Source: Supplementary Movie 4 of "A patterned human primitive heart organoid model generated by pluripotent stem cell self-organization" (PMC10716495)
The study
The authors grow heart organoids from human pluripotent stem cells (by default the iPSC line L1; the movie's line is not stated separately). Embryoid bodies are directed to the cardiac lineage by timed changes in Wnt signalling, then kept in RPMI/B27 medium to day 20. From day 20 to day 30 they are cultured in one of four media, which are compared.

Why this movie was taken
It is one of four matching movies, one per medium. This one shows a representative live day 30 organoid from the EMM2/1 condition: low glucose medium with fatty acids, L-carnitine, T3 hormone and ascorbic acid, plus IGF-1 on days 20-26 only. No drug treatment is described for it. Single panel, transmitted brightfield, 10X; no fluorescent marker, so dark areas are simply where little light passes. No structures are labelled. Scale bar (black, lower right) 200 µm. No clock is printed and the frame interval is not stated; many of the file's frames are repeats.

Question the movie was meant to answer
Does a live organoid grown in this medium show any movement at day 30, and if so, where and with what timing?

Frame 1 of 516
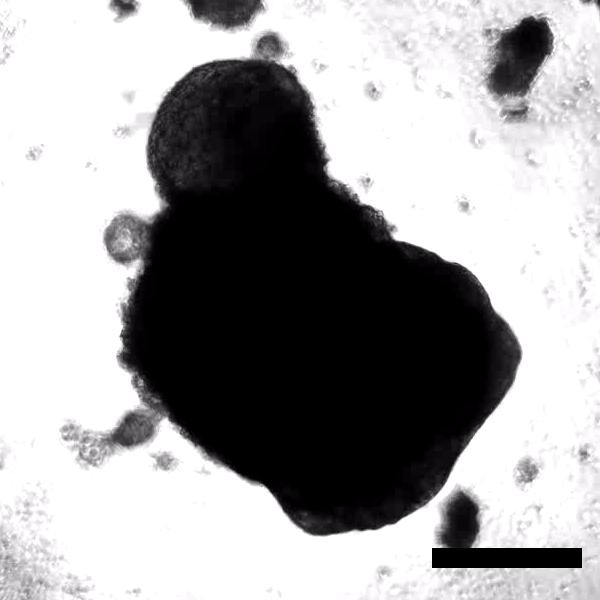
This is a day 30 human heart organoid, a self-organised tissue in which cardiomyocytes are normally packed alongside non-muscle cells such as epicardial, stromal and endothelial cells (PMC8390749). In such tissue, pacemaker-like cardiomyocytes depolarise spontaneously, gap junctions pass the action potential to their neighbours, and calcium entry triggers sarcomere shortening, so coupled regions tug on the whole mass. The EMM2/1 medium pushes this muscle toward maturity: fatty acids and carnitine favour mitochondrial oxidation over glycolysis, T3 promotes maturation of contractile and calcium-handling machinery, and the earlier IGF-1 supports growth. The movie asks whether the tissue beats, where, and how regularly.

At this moment the organoid has a compact body roughly 550 µm long, so thick that almost no light passes, joined at a neck to a rounded lobe about 220 µm across; the whole organoid spans about 650 µm. That lobe transmits a little light and has a smooth, taut outline, so it is probably thinner-walled or partly fluid-filled, though a single frame cannot show a cavity or its cell type. Elsewhere the body's margin alternates between smooth, epithelium-like stretches and ragged ones with small attached buds, probably loosely held or shed cells. One still cannot tell contracted from relaxed; this outline is the reference for any beat.

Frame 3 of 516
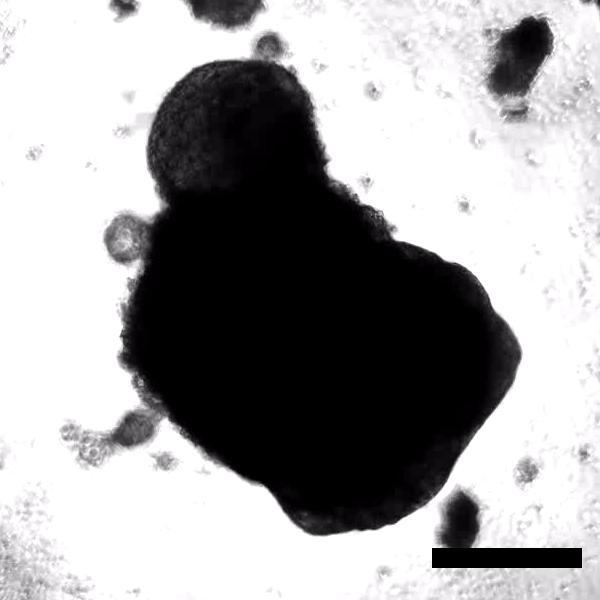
The organoid shows no resolvable contraction over these three frames. The lobe, its neck and the body's margins hold their positions to within about half a micrometre, and the attached buds are not tugged. The faint differences in the lobe's texture are no larger than flicker between frames, so they do not count as wall movement.

This fits cardiomyocytes resting between beats, when calcium has been pumped back into the sarcoplasmic reticulum and the sarcomeres are relaxed. It would fit equally well with tissue that is not beating, or with a contraction too weak or too deep to move the edge. Because the frame interval is unknown and many frames are repeats, this stillness says nothing yet about rhythm.

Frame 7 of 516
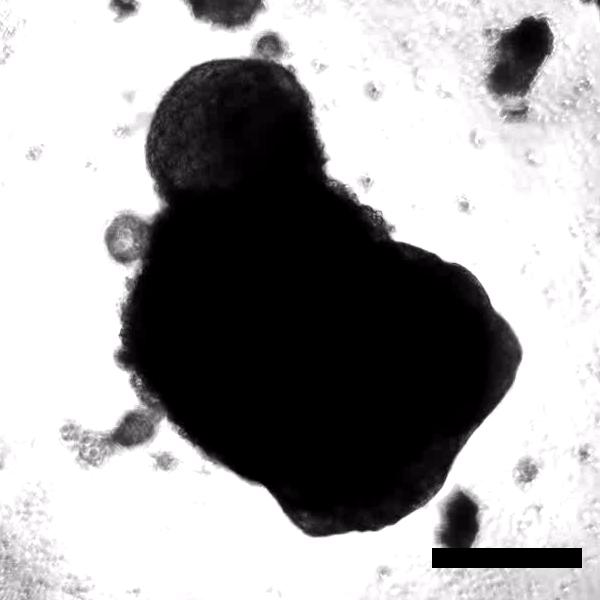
The organoid has started a beat. The tissue holds still until the last frame, when several edges move at once. The smooth margin at the end farthest from the lobe is drawn inward by about 3 µm, the lobe shifts outward by about 2 µm, and the ragged flank of the body pushes out by 2-3 µm. The ragged shoulder beside the neck moves inward by about 1.6 µm, and the attached bud on the opposite flank tips toward the body by about 1 µm. Loose clumps away from the organoid stay put, so this is motion of the organoid rather than stage drift.

The far margin goes in while the lobe and flank go out, so part of the motion is the organoid being carried or rocked toward its lobe, and part is deformation. Calcium released into coupled cardiomyocytes, driving cross-bridge cycling, would produce this. Muscle beneath the indenting far margin is one likely site, but the opaque body hides it, and that margin could also be pulled passively by muscle deeper in. The lobe need not contract itself. With one displaced frame, neither the full stroke, relaxation nor rhythm can be judged yet.

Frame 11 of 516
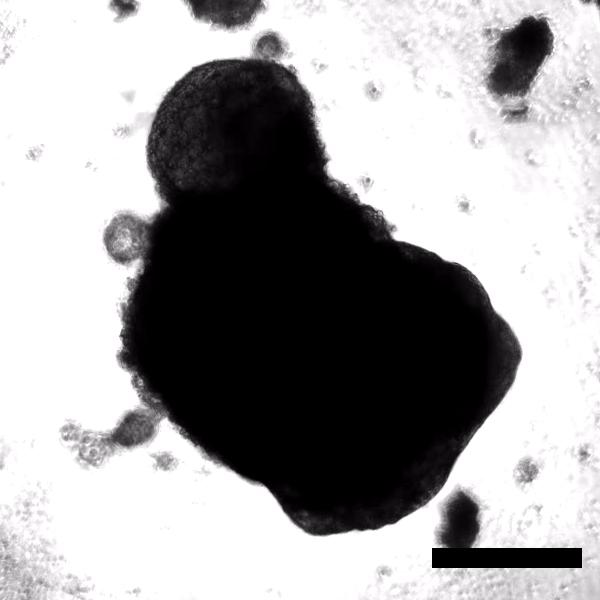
The organoid completes its contraction and then relaxes. The stroke is largest one frame after it began: the smooth far margin is drawn in by about 4.6 µm, the ragged flank bulges out by about 4.4 µm, and the lobe is shifted by about 3-4 µm. The outline then recoils, having lost nearly half of the far margin's indentation one frame later and all but about 0.7 µm by the end. The upper flank bud does not simply return: it swings past its resting place by about 1.5 µm outward, then settles. It therefore probably tilts on its attachment as the margin beneath it bulges.

This reversal strengthens the reading of a twitch rather than drift or slow remodelling. Displacement rises within two frames and decays over about four, as expected if calcium release outpaces its removal, though elastic recoil also shapes the decay. Beneath it, cardiomyocytes are probably returning calcium to the sarcoplasmic reticulum through SERCA and exporting some through sodium-calcium exchange, so cross-bridges detach and stretched tissue recoils; in other cardiac work, T3 raises expression of the SERCA pump (PMC11476369). One cycle establishes motion, but not yet rhythm.

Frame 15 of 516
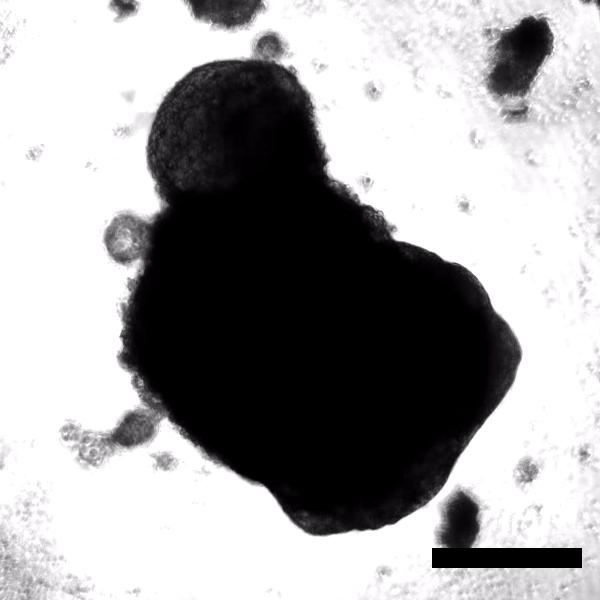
The organoid is now nearly quiet, and its relaxation tails off. The far margin and the lobe's wall complete their last 0.5-0.7 µm of recoil, each frame moving less than the one before, while the ragged shoulder beside the neck and the buds settle to rest. No second stroke begins.

A decaying return to the starting outline fits a discrete twitch followed by rest, and makes slow remodelling less likely. The tail could be the last calcium being cleared or soft tissue recoiling viscously; brightfield cannot separate them. In resting cardiomyocytes, low cytosolic calcium lets troponin-tropomyosin block most cross-bridge binding, while pacemaker-like cells can drift toward threshold for the next action potential; neither process is visible. Stillness at the edges also cannot exclude weak activity inside the opaque body. Because some of these frames may be repeats, the length of the pause is unknown, and rhythm still depends on seeing the same regions move again.

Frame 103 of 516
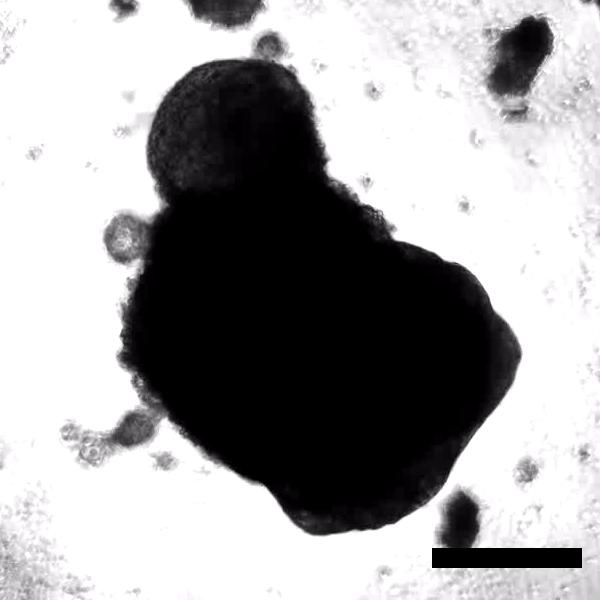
The organoid is beating repeatedly and regularly: seven twitches follow frame 15, peaking near frames 21, 34, 48, 61, 74, 86 and 99. In the last, movement starts at frame 98 and peaks at 99-100. The smooth far margin is then drawn in by about 4 µm, the ragged flank bulges out by nearly 4 µm, and the lobe is shifted by about 3 µm. The upper flank bud first tips slightly toward the body and then swings outward, and by 103 less than 1 µm of displacement remains. The pattern matches the first twitch, which favours a recurring, coordinated contraction over random jostling. The edge is beyond half its stroke for only two to three frames of a 13-frame cycle, so the tissue spends most of its time relaxed.

Pacemaker-like cardiomyocytes probably trigger each beat, with gap junctions recruiting neighbouring muscle, though neither process is visible. Between beats, the resting outline matches that at frame 15, so the organoid is not remodelling or settling into sustained contracture. Without a frame interval, the beat rate stays unknown in real time.

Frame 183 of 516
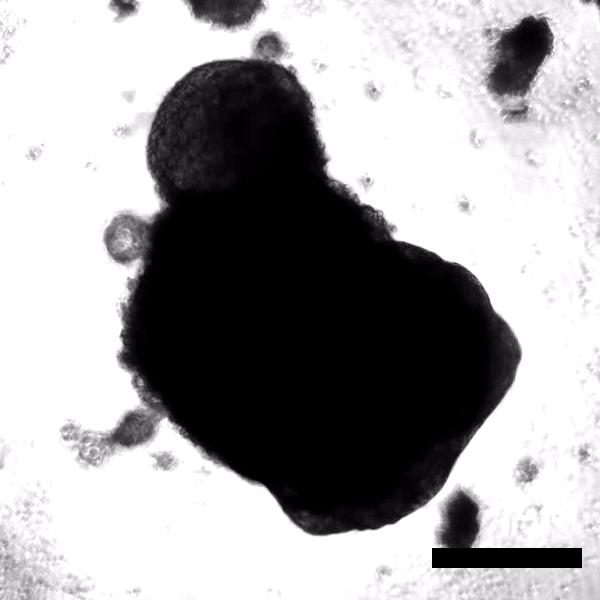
The organoid is still beating, with no visible change in its resting form or stroke size over six more cycles, which peak near frames 112, 125, 138, 152, 165 and 178. In the last, the tissue stays relaxed through frame 176, starts to move at 177 and peaks at 178. The lobe is then shifted by about 3 µm, the ragged flank is out by about 4 µm and the smooth far margin is in by about 4.5 µm, and all are near rest by 181-183. The onset takes about two frames and recovery about four, as expected if calcium release outpaces its removal, though elastic recoil also shapes the decay.

The lobe's neck-side margin and the texture within it shift in the same direction as its outer wall. The lobe is therefore probably being carried by the body rather than inflating, although contraction within the lobe is not excluded. The indentation of the far margin, flanked by corners that push out slightly, shows that the body itself also changes shape.

The matching rest outline shows no lasting shortening, so relaxation is keeping pace with contraction. Each of the six intervals is 13-14 frames, with no skipped or extra beat.

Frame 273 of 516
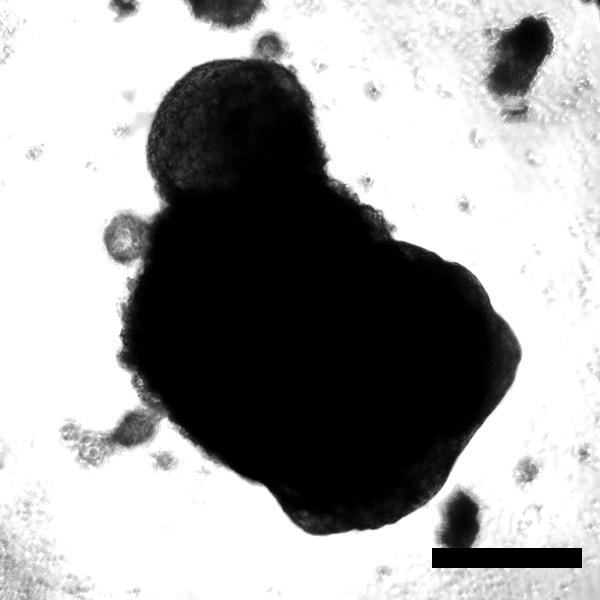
The organoid is still beating at the same strength, and its resting form has not changed. Seven more twitches peak near frames 191, 204, 217, 230, 243, 257 and 270. Through frame 268 it is essentially still. At 269 the bud on the upper flank tips toward the body by about 1 µm while the lobe begins to shift out, and the stroke peaks at 270. The lobe is then displaced by about 3 µm, the ragged flank is out by about 4 µm and the smooth far margin is in by about 4.5 µm. By 272-273 less than 1 µm remains. The same places move in the same directions as before, so the same hidden muscle is probably still driving it.

Every interval in this stretch is 13-14 frames, and no beat is skipped or added. That is what a stable pacemaker-like population coupled to the working muscle would produce, though the source cells are not visible.

The outline, neck and attached buds match frame 183, showing no progressive shortening or detachment. The muscle is evidently still relaxing fully enough between beats to avoid contracture.

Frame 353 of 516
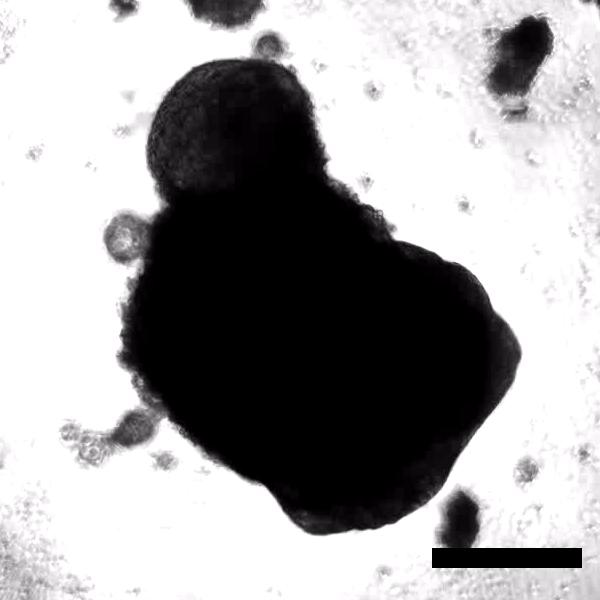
The organoid keeps beating at the same size and in the same places, so its excitation and contraction have neither run down nor spread visibly. Six twitches peak near frames 283, 296, 309, 322, 335 and 348. Before the last, the tissue is at rest through frame 346. At 348-349 the lobe is shifted outward by about 3 µm, the ragged flank is out by nearly 4 µm and the smooth far margin is in by about 4 µm. The upper flank bud tips slightly inward at the start and then swings out, and little more than half a micrometre of displacement remains by 352-353.

Intervals stay at 13-14 frames with none missing, which favours a stable pacemaker-like source.

The resting outline, neck and attached buds match frame 273. The muscle probably has enough ATP for cross-bridge cycling and calcium removal, but the movie cannot show whether fatty acids supply it. Edge displacement also says little about force, since an opaque, bulky mass could absorb much of the shortening and part of the motion is the organoid being carried as a whole.

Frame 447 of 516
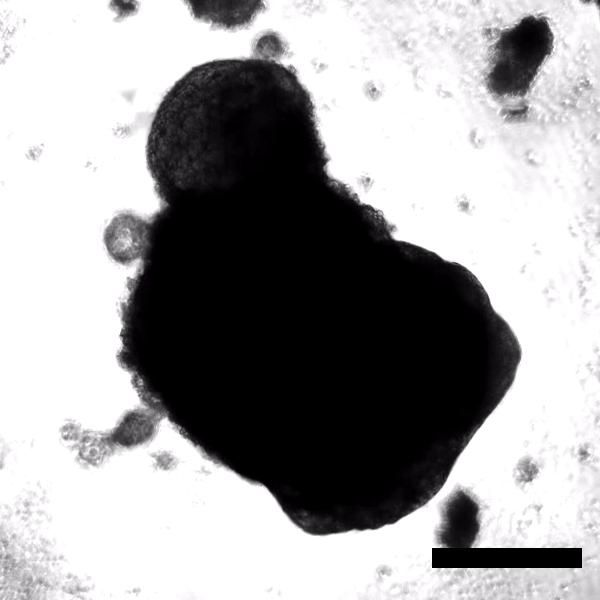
The organoid is still beating at full stroke from the same resting form, so about 90 more frames of activity have brought neither visible fatigue nor contracture. Seven twitches peak near frames 362, 375, 388, 402, 415, 428 and 441. The tissue rests through frame 439. The lobe then starts outward at 440, peaks at about 3 µm at 441 and is within about half a micrometre of rest by 445-447. No second twitch follows in this cycle, and no extra beat appears in the stretch.

The smooth margin at the end farthest from the neck makes one of the largest movements: it is drawn inward by about 4.5 µm into a shallow hollow, while the corners on either side push out slightly and the ragged flank opposite bulges by about 4 µm. Muscle under or near that far margin would explain the hollow, but deeper muscle pulling on it, or rocking of the organoid, could contribute. In other large organoids, poor oxygen diffusion limits the core, but this movie cannot test that here.

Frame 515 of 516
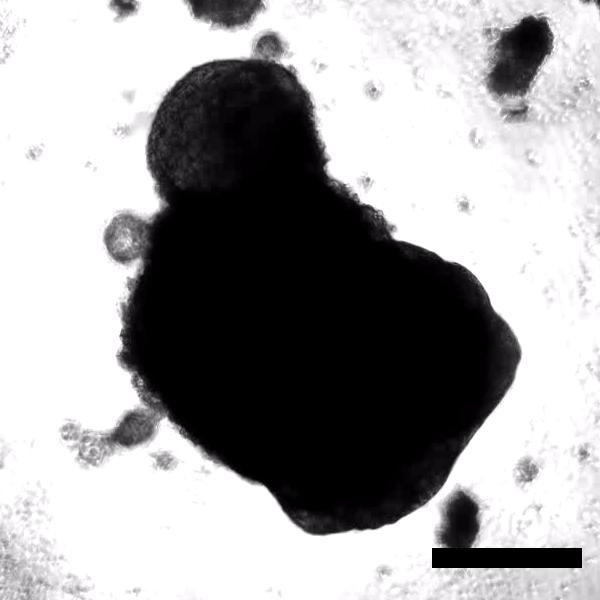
The organoid is still beating at the end of the movie, with an undiminished stroke and complete relaxation. Five twitches peak near frames 454, 467, 480, 494 and 508. In the last, the tissue rests through about frame 505, moves sharply at 507 and peaks at 507-508. The lobe is then shifted by about 3 µm, the ragged flank is out by about 4 µm and the smooth far margin is in by about 4 µm; all are near rest by 510-513. The flank bud again tips in slightly at the start and swings out as the tissue relaxes.

From frame 8 to 508 the organoid makes 39 beats, or 38 cycles averaging 13.2 frames, with none skipped or added. A stable pacemaker-like group coupled to the working muscle would explain this repeated timing and place, though its cells remain hidden.

The resting outline matches frame 447, and the sub-micrometre shift across the whole movie is shared by loose clumps, so there is no lasting shortening. The movie thus supports regular, small but clear contraction, but not a beat rate in real time, nor whether the medium matured the muscle.

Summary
This day 30 heart organoid beats in a regular cycle. In such tissue, pacemaker-like cells depolarise, gap junctions spread excitation, and calcium-driven sarcomere shortening tugs on the mass; brightfield shows only the resulting deformation. In each twitch the smooth margin farthest from the lobe is drawn in by about 4.4 µm, the ragged flank bulges out by about 4 µm, and the lobe shifts outward by 3-4 µm. The upper flank bud tips in by about 1 µm and then swings out. Displacement builds within about two frames, recoils over about four with a faint tail, and the tissue rests for the remainder of the cycle.

There are 39 beats from frame 8 to 508, averaging 13.2 frames apart, with no skipped or extra beats. Intervals vary by well under a frame and lengthen by about 2% from the first ten to the last ten. Stroke size does not decline. The rest outline is unchanged apart from a sub-micrometre drift shared by loose clumps, so relaxation is complete at the edge and there is no visible contracture.

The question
Yes, the organoid moves, and the movie answers that clearly. Relative timing is also clear: a brief twitch about every 13 file frames, throughout. The beat rate in real time is not answered, because the frame interval is unknown.

Location is answered partly. The far margin, flank, neck shoulder, lobe and upper bud all move. The long sloping edge below the flank also pushes out near the flank, but its lower end and the upper edge beyond the shoulder hardly move. The opaque body hides which cells contract and which are carried. The motion is small, but the matching control-medium organoid has edge strokes of similar size, so it should not be called weak. Force and maturity cannot be judged.

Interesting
First, the rhythm is very steady without any described pacing. This suggests one dominant pacemaker region, or well-coupled automatic muscle. I am confident of the regularity, but not of its source. Calcium or voltage mapping would find the origin, and ivabradine with HCN4 staining would test for a pacemaker-like current.

Second, the far margin hollows while the flank and lobe move out. Roughly half of the edge motion is a common shift toward the lobe and flank, as if the organoid rocks on the dish; the rest is change of shape. The projected outline grows by about 0.5% rather than shrinking, so shortening in one region may squeeze near-incompressible tissue or an enclosed fluid space toward softer margins, or toward the plane of view. I am confident of the directions, but the mechanism is a guess. Light-sheet imaging of live sarcomere and calcium reporters would separate active from passive strain.

Third, the lobe seems to be carried rather than contracting: its wall, texture and neck-side margin shift together. The hollowing far margin is a candidate site of muscle. Cardiomyocytes may therefore be unevenly distributed. My confidence is low to moderate. Sectioning the same organoid and staining for TNNT2, WT1 and endothelial markers would test this.

